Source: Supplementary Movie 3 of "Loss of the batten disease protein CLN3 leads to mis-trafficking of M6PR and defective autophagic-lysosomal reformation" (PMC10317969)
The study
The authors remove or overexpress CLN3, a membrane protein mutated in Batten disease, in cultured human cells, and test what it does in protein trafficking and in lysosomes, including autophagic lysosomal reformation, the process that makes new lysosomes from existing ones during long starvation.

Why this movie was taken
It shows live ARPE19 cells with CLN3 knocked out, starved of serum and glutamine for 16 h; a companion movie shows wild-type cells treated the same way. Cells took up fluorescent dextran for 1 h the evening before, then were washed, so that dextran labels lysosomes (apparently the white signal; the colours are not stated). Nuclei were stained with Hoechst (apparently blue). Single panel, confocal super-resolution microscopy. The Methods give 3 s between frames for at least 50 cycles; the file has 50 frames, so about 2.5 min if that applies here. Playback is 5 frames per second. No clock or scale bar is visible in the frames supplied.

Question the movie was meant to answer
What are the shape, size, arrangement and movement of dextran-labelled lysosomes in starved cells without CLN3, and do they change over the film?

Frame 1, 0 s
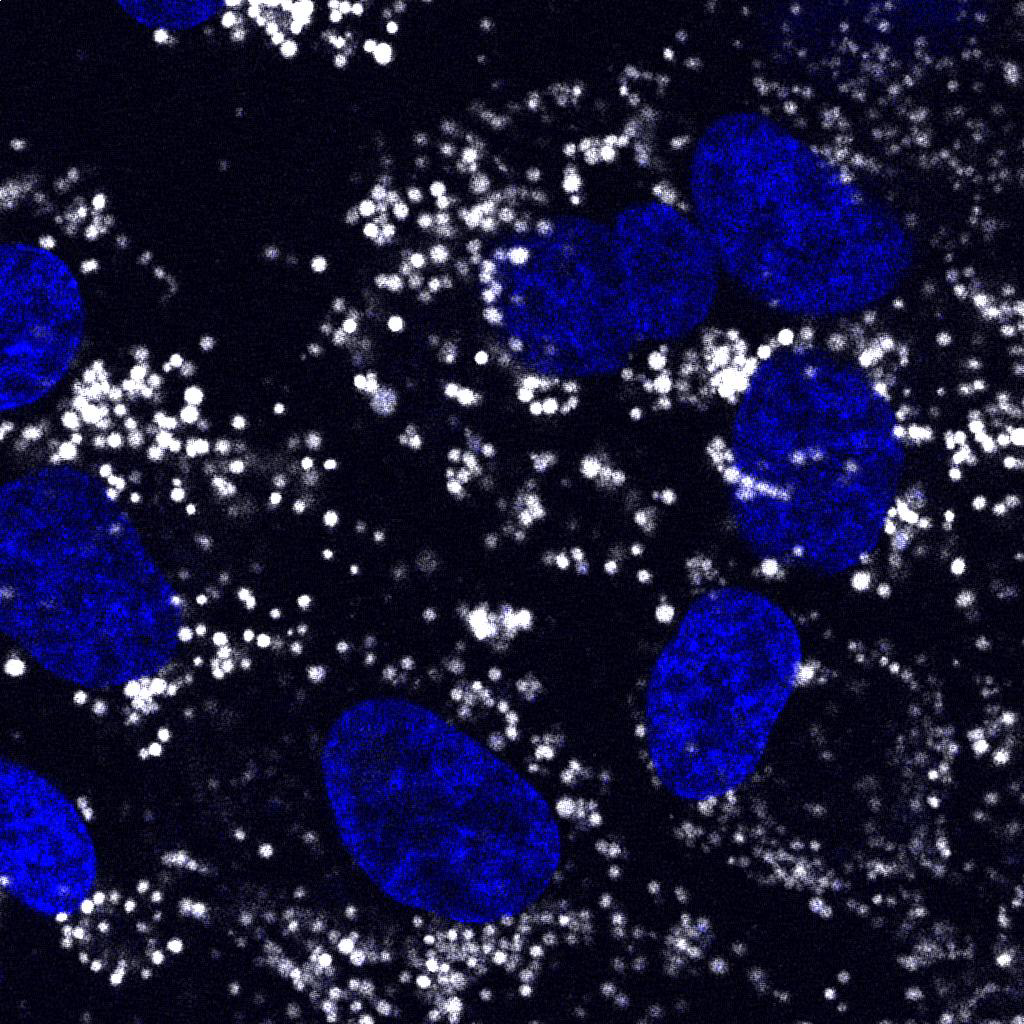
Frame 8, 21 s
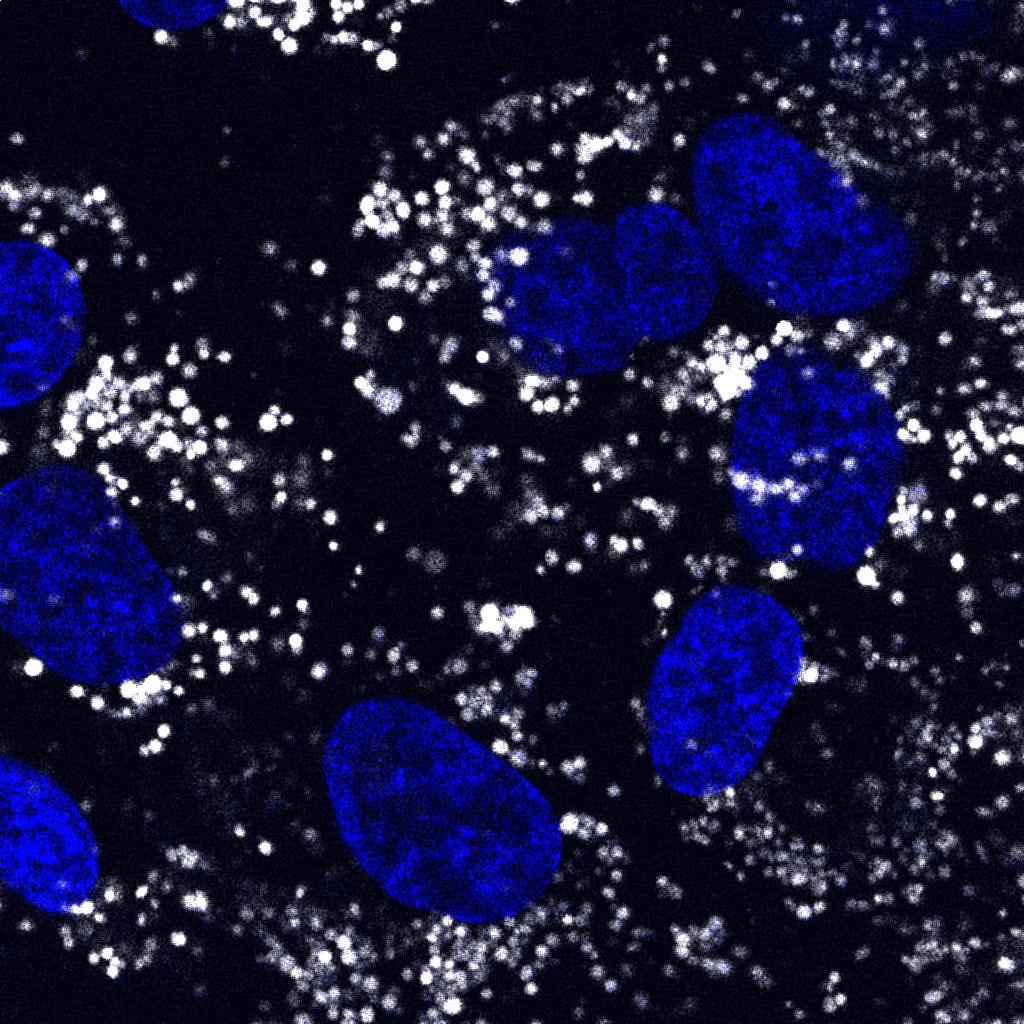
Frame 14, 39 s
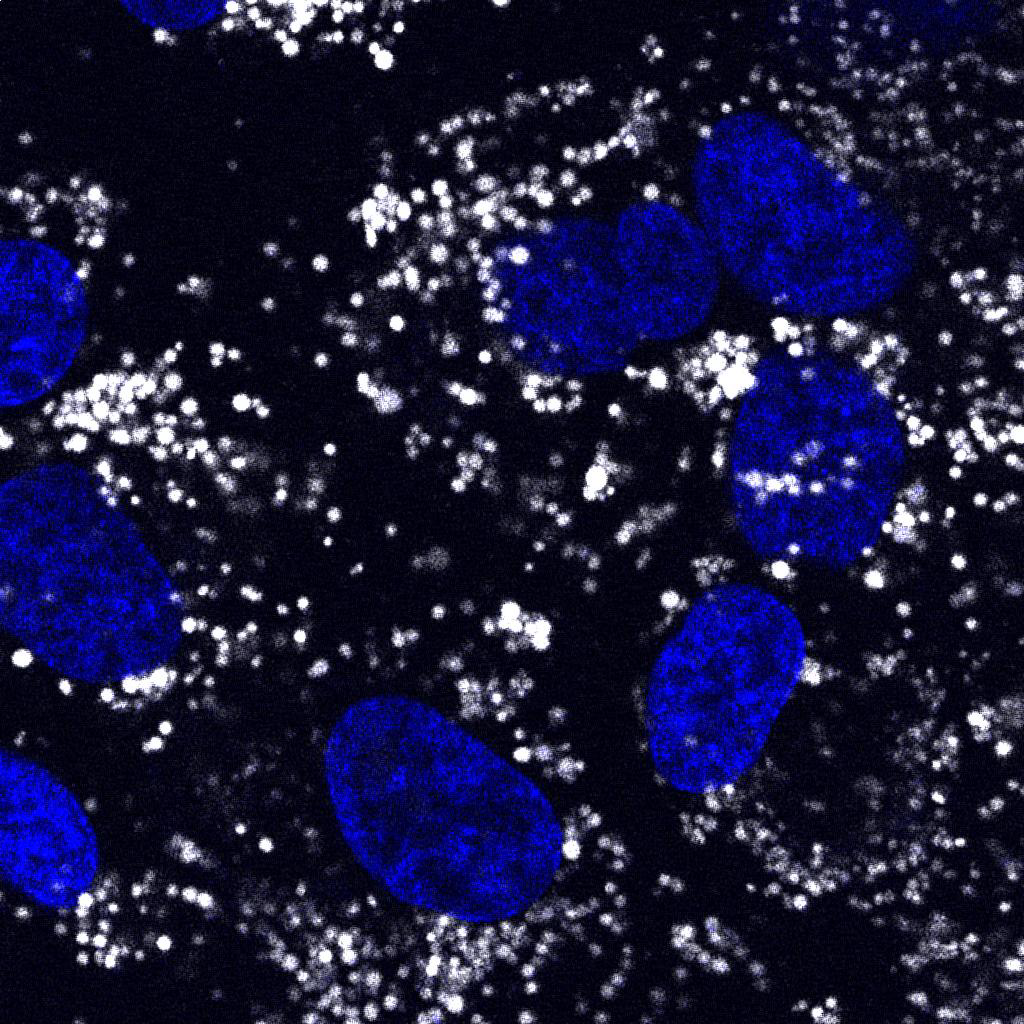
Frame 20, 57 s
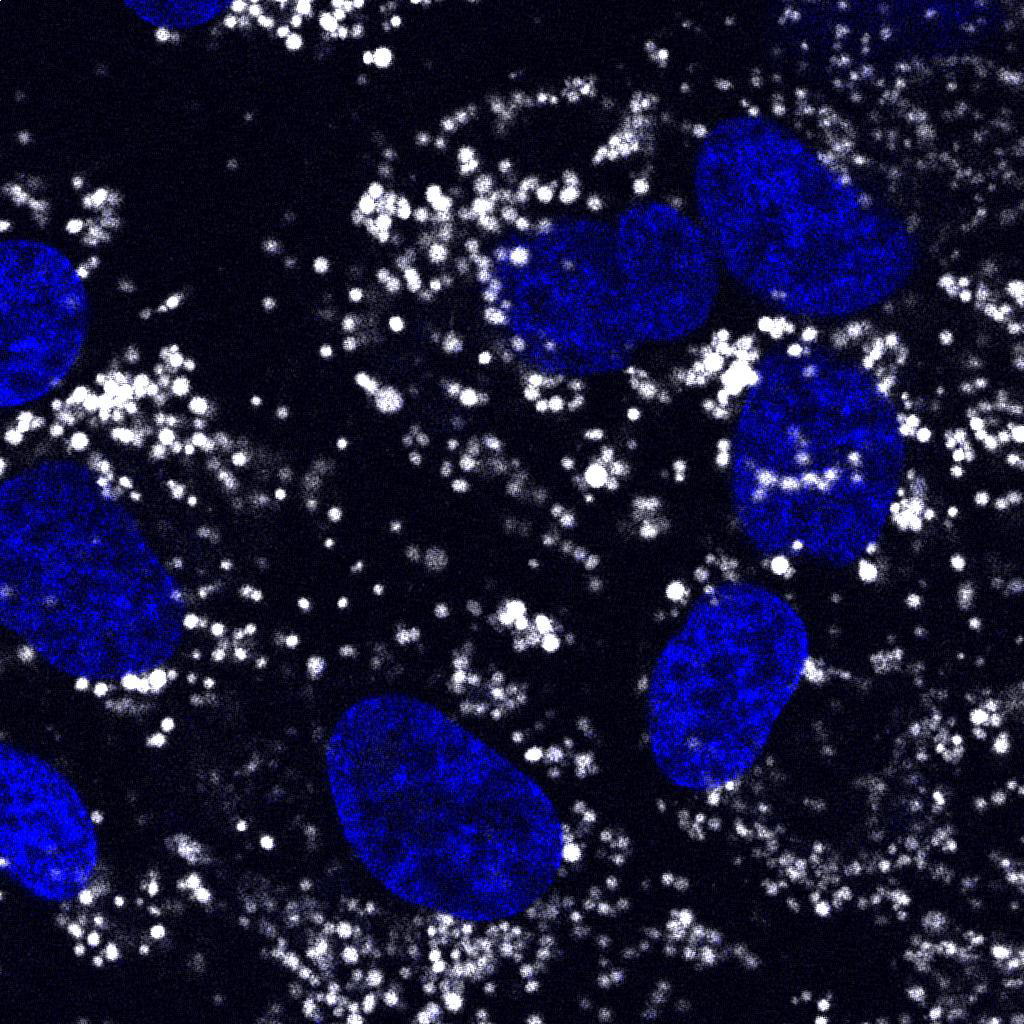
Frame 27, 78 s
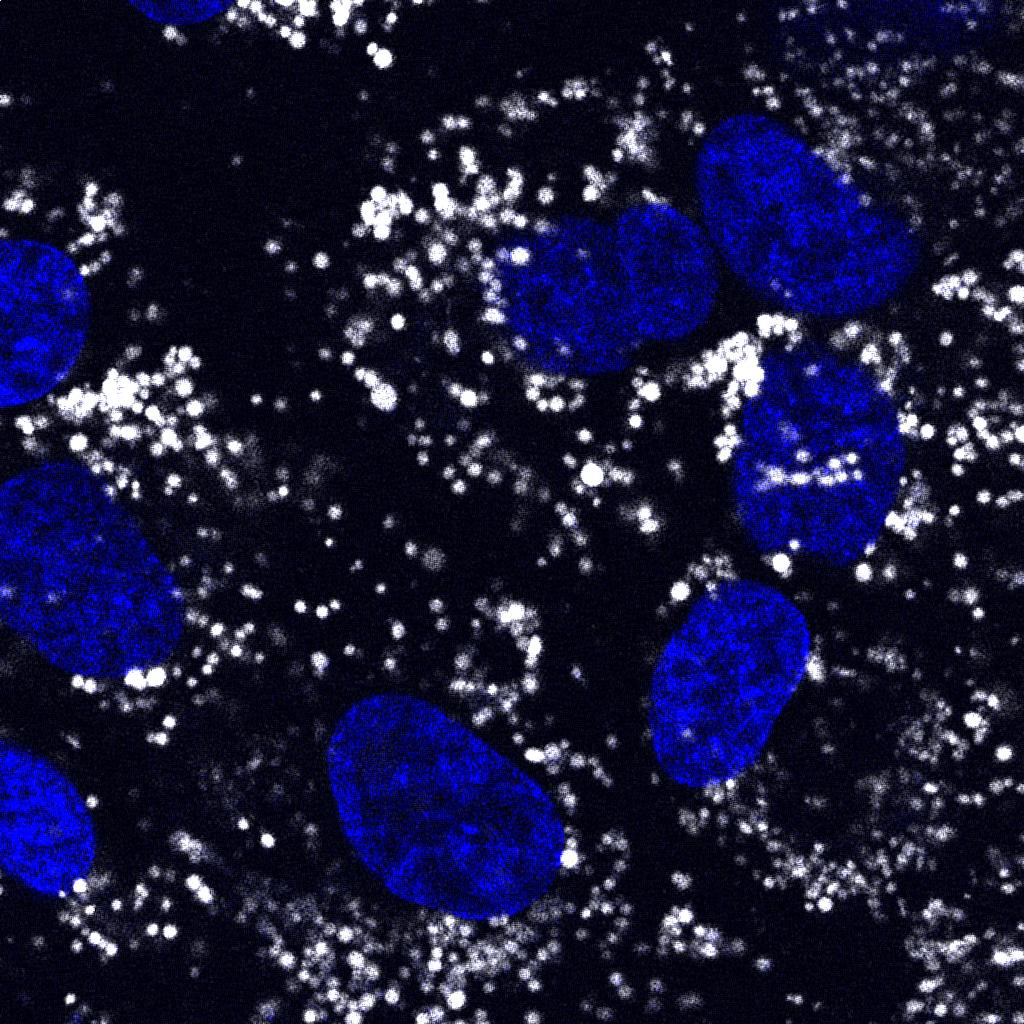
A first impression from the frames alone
Lysosomes follow a lasting path along a nuclear groove, joined to the juxtanuclear cluster by an edge chain. Seen: a line of dextran-loaded lysosomes persists across this nucleus for the whole film although its beads change. At 0 s it continues into an arc on the nuclear edge. From about 63 s a chain descends from the cluster along the edge. By 138-147 s cluster, edge chain and row nearly form one L-shaped path. Beads become sparser near the left end and gather at the inner end from about 111 s. A dim upright branch joins the row at about 48-69 s. A faint Hoechst crease continues the line of the row in some frames (for example 12 s). Inference: lysosomes may travel on a microtubule bundle lying in a nuclear fold and connected to the centrosomal region, so the row would be a transport route and not a stalled tubule. The notes describe the parts but not this shared, persisting path or the inward gathering. A link to CLN3 loss is not shown.

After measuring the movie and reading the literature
Lysosome row slides across one nucleus, then stops
In one starved cell without CLN3, a single file of lysosomes slid a few micrometres from the rim of the nucleus to over (or into a fold of) it within about a minute and then stopped, with no visible supply from the dense lysosome cluster nearby.

What the pixels cannot show comes first: there is no microtubule, centrosome or nuclear-envelope marker and no z-stack, so the proposed microtubule route in a nuclear fold is untested. The evidence is one event on 1 of about 10 nuclei, and 0 of 2 other movies shows it.

The first reader saw a line of lysosomes across one nucleus, an edge chain and a dense cluster, and proposed a lasting route joining them. The line is real. After registering the nucleus by its Hoechst texture, a kymograph shows parallel streaks moving inward during frames 1-22, then standing nearly still. The rear bead goes from x=113 to 154 by frame 25 and stays; two dim beads on the same nucleus do not move. In the raw movie the row shifts 49 px over the first minute. Beads just below and right of the nucleus shift 6 px or less, though the cluster shifts about 18 px and mid-cell beads about 13 px. Dextran in the row strip more than doubles and then levels off. So a file of lysosomes slid from the rim over the nucleus and parked, at roughly 0.05 um/s, slow for motor runs. Nuclear rotation comes mainly after the row stopped. Only one moving bead could be tracked for the whole film, and one faint streak moves outward at frames 26-32.

The rest came out against or undecided. Between frames 11 and 33 no bead lies in the corner between edge chain and row, and the second chain reaches it only at the end; nothing is seen to pass from the cluster to the row. The late L shape thus comes from two separate events. No Hoechst crease was detected, although a shallow one would be missed. Hoechst is dimmer under the row than display clipping predicts, but an isolated bead shows a smaller version of this, so surface and fold cannot be separated.

The text searched does not describe this. The Fig. 7b knock-out panel appears to be the same field, flipped and wider, with no bright row, which suggests the row is transient; the time between still and movie is unknown. The image pages of Supplementary Figs 7 and 8 were not seen. One event says nothing about CLN3.

The nearest opened paper, PMC8863768, shows lysosomes gathering at a nuclear groove; PMC5362417 shows late endosomes in invaginations. What is left is the time course of one group entering and stopping. I judge it ordinary guided lysosome movement beside a nucleus.

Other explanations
1. Lysosomes drawn into a true nuclear-envelope groove or invagination: about 20%. For: Hoechst under the row is lower than clipping predicts; confined file. Against: an isolated bead shows a smaller version of the same loss; no detectable crease ahead of or behind the row; the vacated part is if anything brighter; single plane. 2. Bulk cytoplasmic flow, cell movement or nuclear rotation: about 12%. For: the cluster moved 17 px and mid-cell 12 px, also rightward; the nucleus shifts about 10 px in x and 11 px in y and turns nearly 6 degrees over the film, about 40% of the y shift before frame 21. Against: rotation and x shift come mainly after the row stopped; the row moved 49 px, about three times the cluster. 3. Focus drift through a tilted chain: about 5%. For: one plane. Against: the rear bead keeps its identity for 50 frames and 2 beads on the nucleus stay put. 4. A stalled lysosomal tubule: about 3%. For: nearly continuous in the first frames. Against: it resolves into separating beads.

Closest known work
Nearest opened: PMC8863768 (opened in part): B cells turn a nuclear groove to the immune synapse, where the MTOC sits and lysosomes gather. Same: lysosomes, groove, centrosomal region. Differs: lamin-marked groove in B cells; no file of lysosomes followed across a nucleus. PMC5362417 (opened in part): Rab7 late endosomes inside nuclear-envelope invaginations, with sections, SUN2 staining and live frames. Same: late endocytic organelles in nuclear folds. Differs: EV-loaded cells, about 0.3 per cell; no group sliding in the passages read. PMC4579783 (opened in part): nuclear-envelope-associated endosomes of limited mobility; no overlap with Lamp1, so a different organelle. Search abstracts only: PMC9452499, PMC8938451 (two-way lysosome transport and juxtanuclear gathering), PMC10415338 (Rab7 endosomes and nuclear invaginations). LEFT AS NEW: only the time course of one file entering and parking together.

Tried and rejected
Patch tracking failed on a library argument and was replaced by integer-shift correlation. Three-frame windowed kymograph displacement gave several values at the search limit, so it was not used for speed. Greedy tracking held one moving bead for the full film; the rest were lost in crowding, so the group claim rests on kymograph streaks and patch motion. The first crease profiles were contaminated by bead halos and were replaced by a dilated mask with a null and injected dips. Searches for lysosome trains or lysosomes in nuclear folds found nothing closer in the titles and openings returned.

